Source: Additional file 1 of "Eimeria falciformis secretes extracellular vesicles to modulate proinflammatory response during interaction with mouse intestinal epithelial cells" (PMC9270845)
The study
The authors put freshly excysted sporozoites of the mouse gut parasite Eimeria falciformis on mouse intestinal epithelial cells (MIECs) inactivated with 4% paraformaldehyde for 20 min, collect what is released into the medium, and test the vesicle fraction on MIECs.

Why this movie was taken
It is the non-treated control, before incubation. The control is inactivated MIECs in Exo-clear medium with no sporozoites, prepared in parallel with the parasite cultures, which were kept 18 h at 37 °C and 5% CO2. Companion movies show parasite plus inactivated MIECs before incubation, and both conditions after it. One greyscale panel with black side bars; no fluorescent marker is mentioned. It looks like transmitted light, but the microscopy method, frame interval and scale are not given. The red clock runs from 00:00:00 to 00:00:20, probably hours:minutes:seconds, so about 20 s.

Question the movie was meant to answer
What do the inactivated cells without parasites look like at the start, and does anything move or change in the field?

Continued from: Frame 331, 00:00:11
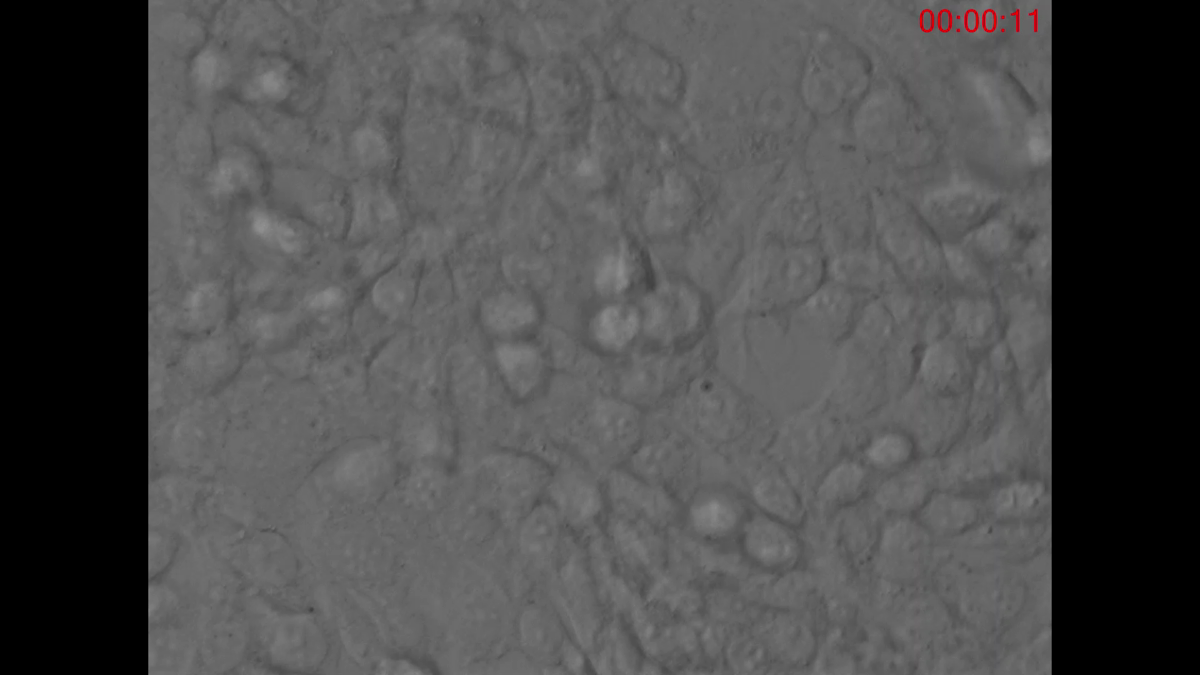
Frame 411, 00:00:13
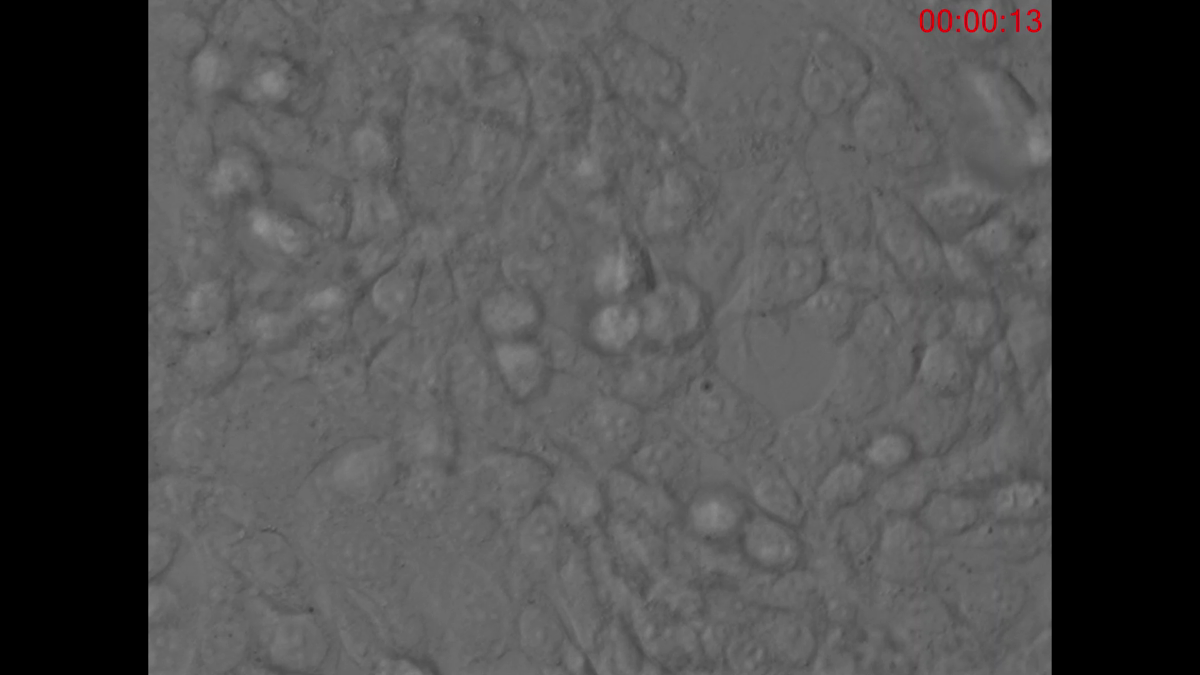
The fixed epithelial layer shows no cell activity over these nearly three seconds. Among the crowded cells to the left of the rounded pair, narrow dark clefts converge where elongated cells meet, and they neither widen, shorten nor shift. The rounded cells keep their contacts without blebbing, and no sporozoite-like body appears.

These clefts are probably cell borders or tapered cell ends, perhaps drawn out by tension before fixation. In living epithelia, actomyosin pulls on such contacts and makes them fluctuate, usually over tens of seconds to minutes. Crosslinking should preserve the stretched shape after the motors stop, so the clefts may record past tension without showing present force. Thirteen seconds is still short for this test.

Only the tiny granule at a cell border far from the gap keeps wobbling in place. It neither travels nor follows a path, which fits thermal motion better than transport by motors.

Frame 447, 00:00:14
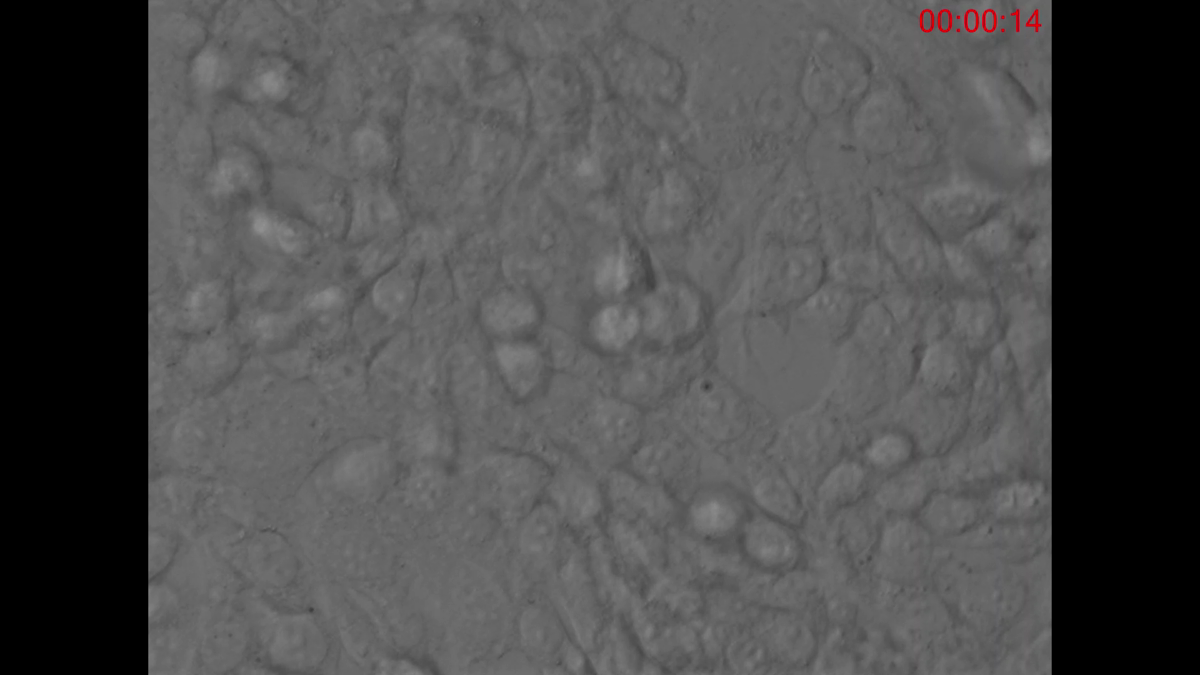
The fixed epithelial layer shows no cell activity over this second: the margin and spurs of the gap, the crevice beside the rounded cell and the paired cells all keep their places, and nothing glides across the layer. The one restless granule still flickers in its spot at a cell border.

The control is also useful for how parasites would be recognised. A few bright, elongated bodies, such as the one among the rounded cells far to the left of the gap, lie still against the layer. That one is as broad as the cells beside it and looks like two bright lobes pressed together, so it is probably a pair of epithelial cells that were partly detached or seen edge-on when fixed. *Eimeria* sporozoites are instead slender, and across the genus they carry a prominent pair of refractile bodies (PMC10081493). Slender, tapered form with such bodies would therefore identify a sporozoite better than brightness or elongation alone. Gliding or flexing would add to the case, but a resting sporozoite would show neither. Stillness here remains consistent with inactivation without proving it.

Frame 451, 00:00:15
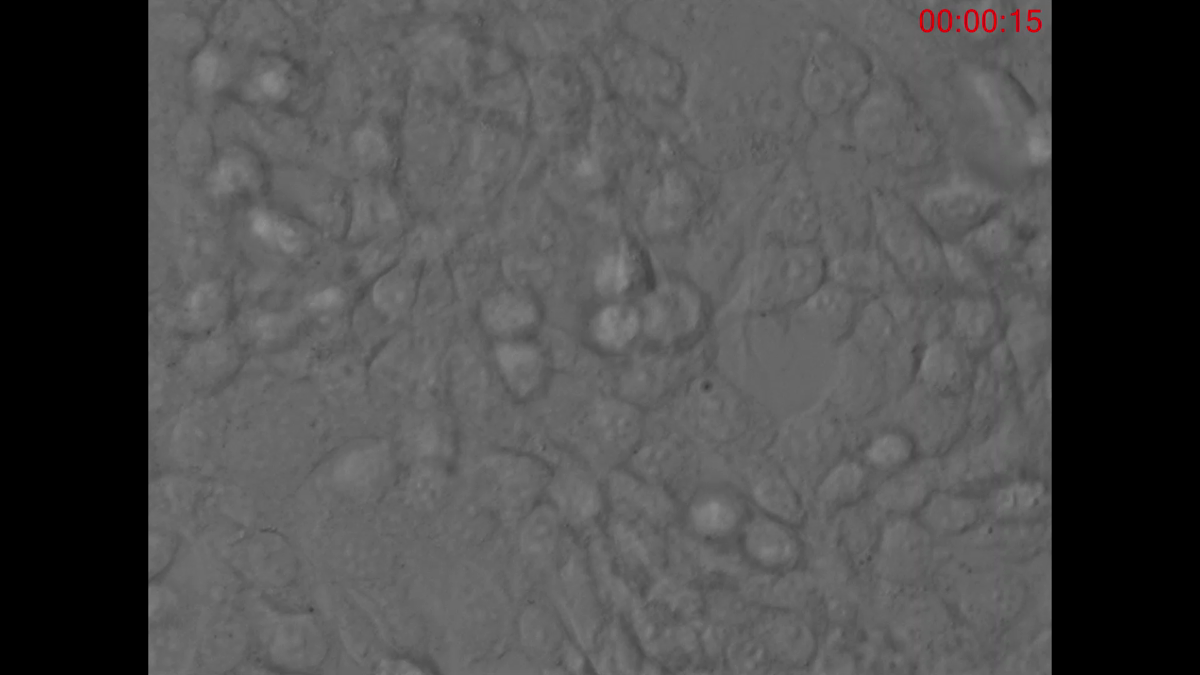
The fixed epithelial layer does not change across this step, which lasts little more than a tenth of a second. The cells around the gap keep their borders and contacts, the rounded cells do not bleb, and no sporozoite-like body appears. The spurs on the gap's upper margin look fainter, but fine texture softens across the layer at the same time and the margin stays put, so this is compression and not protrusions withdrawing.

The spread cells also preserve some of their state before fixation. Several nuclei above the gap still contain distinct nucleolus-like spots. In living animal cells, nucleoli are where ribosomes are made, and they disassemble during mitosis, so these cells were probably in interphase when paraformaldehyde stopped them. The spots do not mean that ribosome production continues: crosslinking can preserve a nucleolus after its activity ends. The layer thus looks like well-preserved host tissue, but its appearance alone cannot confirm that it is inactive.

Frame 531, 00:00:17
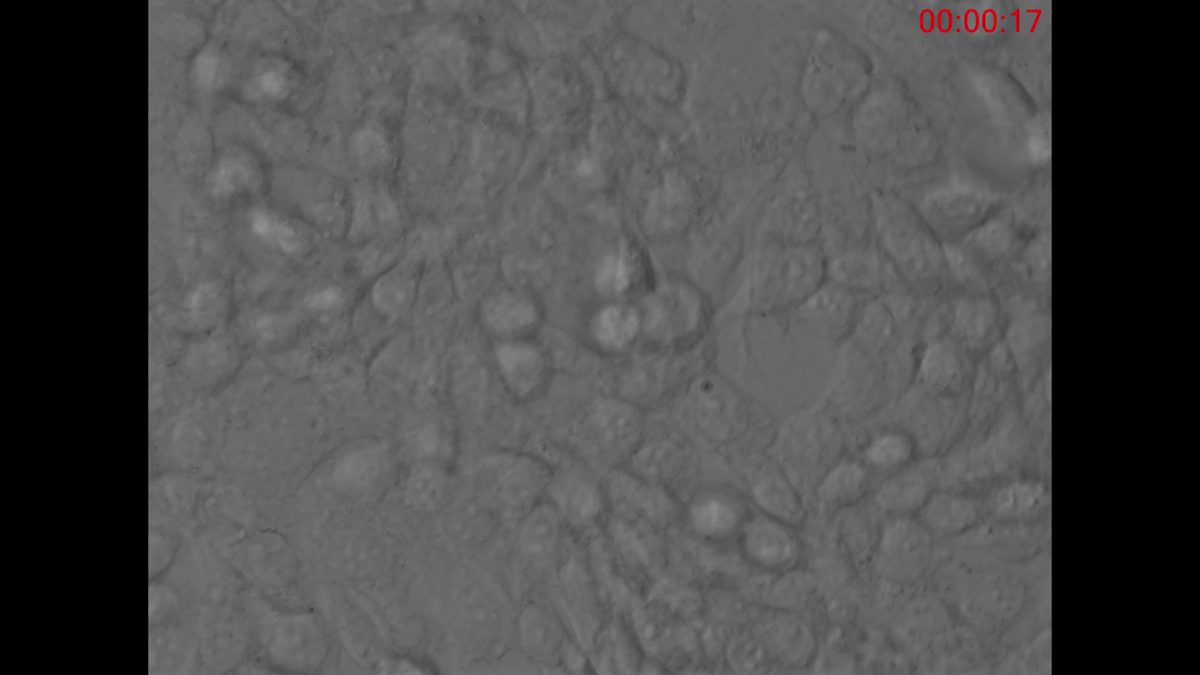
The fixed epithelial layer shows no cell activity over these nearly three seconds. The spurs on the gap's upper margin, which looked fainter last time, sharpen again at the same positions and lengths. This supports compression flicker over withdrawing protrusions. The crevice beside the rounded cell and the neighbouring bright oval cell also stay put, and no sporozoite-like body crosses the cells.

This stillness applies to cell shape, not to every molecule. Paraformaldehyde mainly crosslinks proteins, so it should hold the cytoskeleton and junctions in place, but it reacts poorly with most membrane lipids. In other cells fixed with paraformaldehyde alone, lipids and some membrane proteins still diffuse within the membrane (PMC5051640). The cells here may therefore be mechanically locked while their surface membrane remains partly fluid, which would leave some passive shedding possible. Neither diffusion nor shedding of small vesicles would be visible at this resolution.

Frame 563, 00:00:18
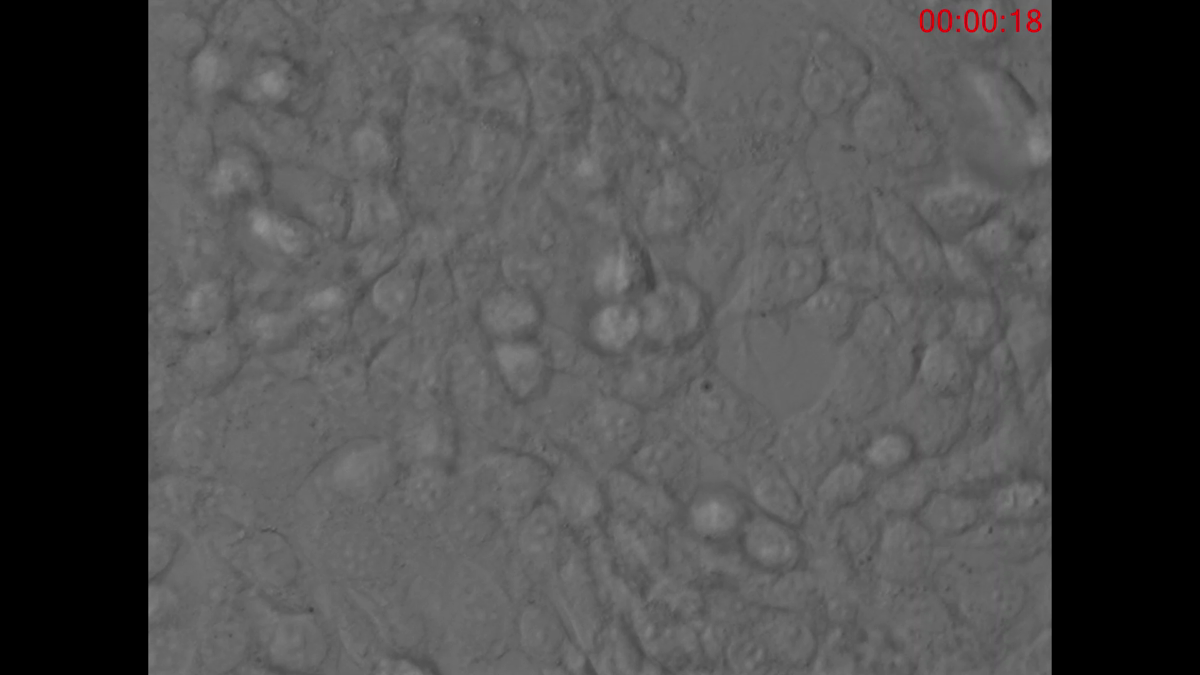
The fixed epithelial layer shows no cell activity over this second. The bright oval cell below the gap keeps its contact with its neighbour, the rounded cells do not bleb, and the gap's margin and spurs stay in place. No sporozoite-like body appears.

The layer may be mechanically locked and still be recognisable to a parasite. Paraformaldehyde acts mainly on protein amines and leaves most sugars largely unmodified, so the glycans coating these cells probably survive. In the chicken parasite *E. tenella*, the secreted adhesin MIC3 binds sialic acid-bearing glycans on host cells, although not those ending in the N-glycolyl form (PMC3192848). Whether *E. falciformis* uses comparable sugars on mouse cells is a guess here. Fixed cells could therefore still offer attachment cues while being unable to respond with actin remodelling or active secretion. With no parasites and no surface marker here, this control can show only that the cells keep their shape and position.

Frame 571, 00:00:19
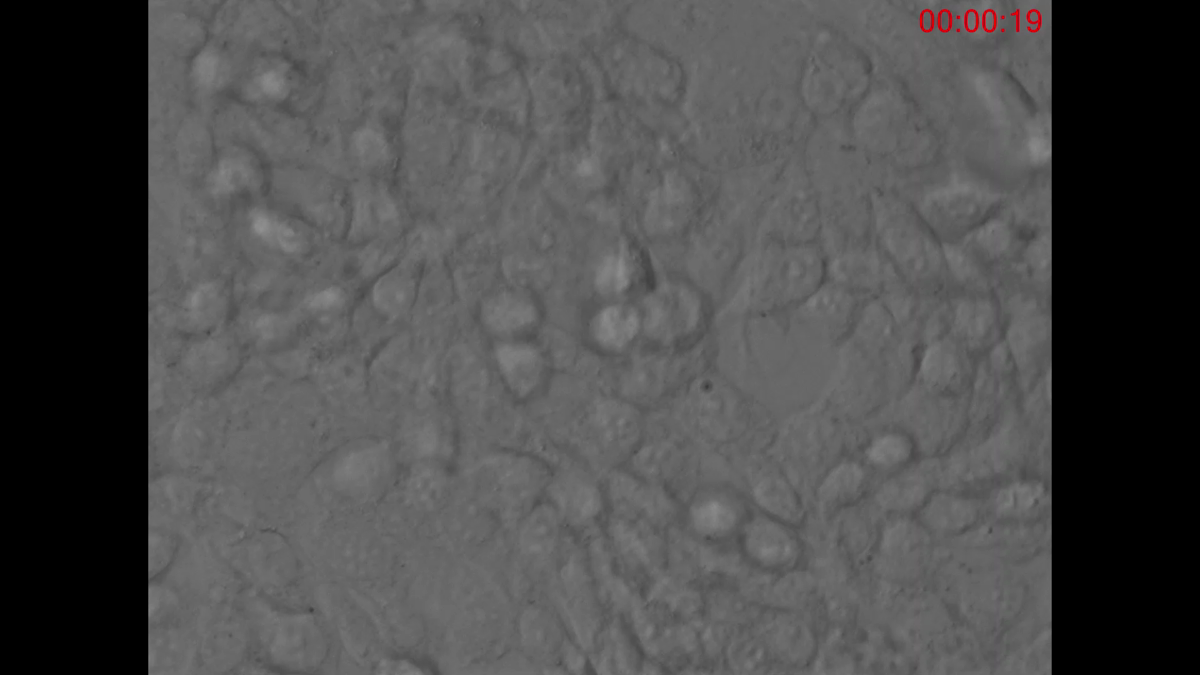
The fixed epithelial layer does not change across this step of about a quarter of a second. The rounded cells below the gap keep their shape and contacts, the gap's spurs and nearby dark specks hold their places, and no sporozoite-like body appears.

Nineteen seconds since the start now make a somewhat stronger test. On the earlier assumption that the rounded cells are 10–15 µm across, a live edge advancing steadily at 0.1 µm per second would have moved nearly 2 µm, enough to notice, and none has. Fast ruffling or blebbing is therefore unlikely here, though slow crawling and quiet living cells are not excluded.

This stability describes only the start. Some formaldehyde adducts and crosslinks are reversible, and warmth over hours can favour their release, so 18 h at 37 °C might loosen the layer or let material escape without any cell being alive. The matching control after incubation is needed to test that.

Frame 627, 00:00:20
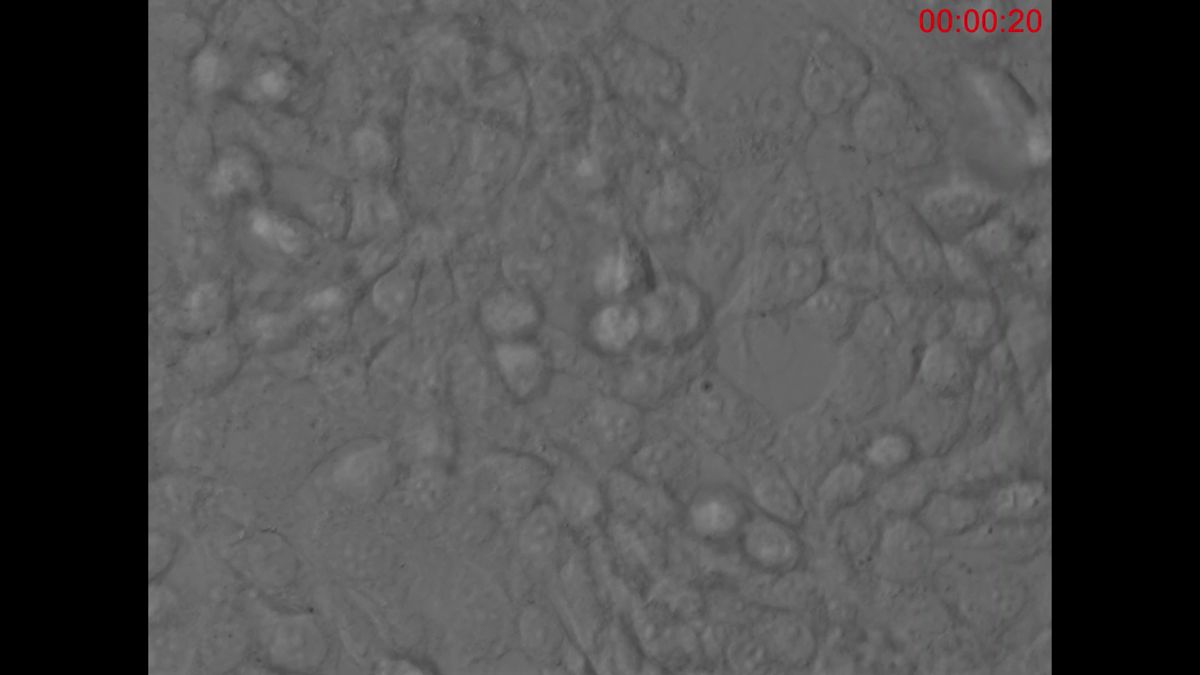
The fixed epithelial cells end the recording as they began, with no visible activity in these last two seconds. The narrow dark clefts that converge among the crowded cells to the left of the rounded pair keep their lengths and meeting point, the pair keeps its contact, and no sporozoite-like body appears. The tiny granule at a cell border far from the gap is still wobbling and flickers more strongly than in any earlier interval, so at least one particle remains free to jitter.

Twenty seconds only begins to reach the time over which living junctions fluctuate under actomyosin pull, so the steady clefts add modest support for a locked cytoskeleton. From start to end, patches of the layer kept their places relative to one another to within about a hundredth of the width of a rounded cell. The movie therefore answers its question narrowly: at the start, these cells keep the architecture of an epithelial layer and none of them visibly moves, while small granules can still tremble in place, probably by thermal motion. Small jitter in the parasite culture would thus not by itself mean life; travel or flexing of a slender body would say more. Whether the cells are metabolically dead, or shed membrane too small to see, would need a viability assay and particle measurements of the no-parasite medium after incubation.

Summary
The mouse intestinal epithelial cells form a crowded, incomplete layer that paraformaldehyde should have locked by crosslinking its proteins. Living cells of this kind would remodel actin, pull on their junctions and traffic membrane. Fixation should stop these activities while leaving a host surface for sporozoites to touch.

From 00:00:00 to 00:00:20 the cells kept their architecture. Spread cells held their borders and nucleolus-like spots, and the margin and spurs of the smooth gap stayed in place. The rounded pairs and the central cluster neither blebbed, separated nor detached. From start to end, patches of the layer kept their relative places to within about a hundredth of a rounded cell's width. Most small specks also held position, probably stuck to the layer or held in a gelled interior. At least one did not: a tiny granule at a cell border wobbled and flickered in place throughout, probably by thermal motion. Brief softening of fine texture, as at 00:00:11 and 00:00:15, left outlines unmoved and is compression. The prominent dark grain beside the central cluster is dirt in the optics and says nothing about the cells.

This stillness fits a crosslinked cytoskeleton. It is modest evidence, because quiet living cells change little in 20 s, and molecular events such as vesicle shedding are invisible here.

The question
At the start, the inactivated cells look like a well-preserved epithelial layer of mostly polygonal or elongated cells with scattered rounded ones. I saw no cell move and no sporozoite-like body glide through; the only motion found is small in-place jitter of granules, clearest in one at a cell border far from the gap. The movie answers the question clearly for cell shape and position over 20 s: the frames at 00:00:00, 00:00:05, 00:00:10, 00:00:15 and 00:00:20 show the same cells, contacts and gap margin. It answers only partly whether the cells are inactive, since there is no living comparison, scale or viability marker. It cannot show what happens during the 18 h incubation or whether vesicles are released. The companion no-parasite film labelled after incubation pans and ends on this same field, unrotated, with the same pairs, spurs and gap. Either the layer was preserved through incubation and found again, or the two films were taken close together; the frames cannot decide.

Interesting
1. Rounded cells sit in pairs and small clusters among the spread cells. They could be dividing, dying or loosely attached cells caught by fixation; shape cannot decide. If many were dying, they could add membrane debris to the vesicle fraction. Fixation itself could too: paraformaldehyde alone can make cultured cells release plasma-membrane vesicles over hours (PMC13613478). I am sure of the shapes, not the cause. DNA, phospho-histone H3 and cleaved caspase-3 staining would distinguish the cell states, and particle counts of the no-parasite medium would test shedding.

2. A faint curved line crosses the smooth gap and keeps its course throughout, so part of the gap may be a very thin cell edge and not bare substrate. Confidence is low. Phalloidin and membrane staining, or interference reflection imaging, would test it; the answer matters for where sporozoites can touch cells.

3. One granule trembles while its neighbours stay still. I am confident that it moves and less sure why: it may be tethered debris or a particle in a fluid pocket. It means that jitter alone is no sign of life in the companion cultures. Motility is not a complete test either, since most sporozoites near the end of the parasite film after incubation hold their places for about 3 s. Those are slender and curved, unlike the broad bright bodies lying on this layer. A sporozoite-specific antibody or pre-labelled parasites would settle identity, and tracking the granule at high frame rate would show whether its motion is confined and random.

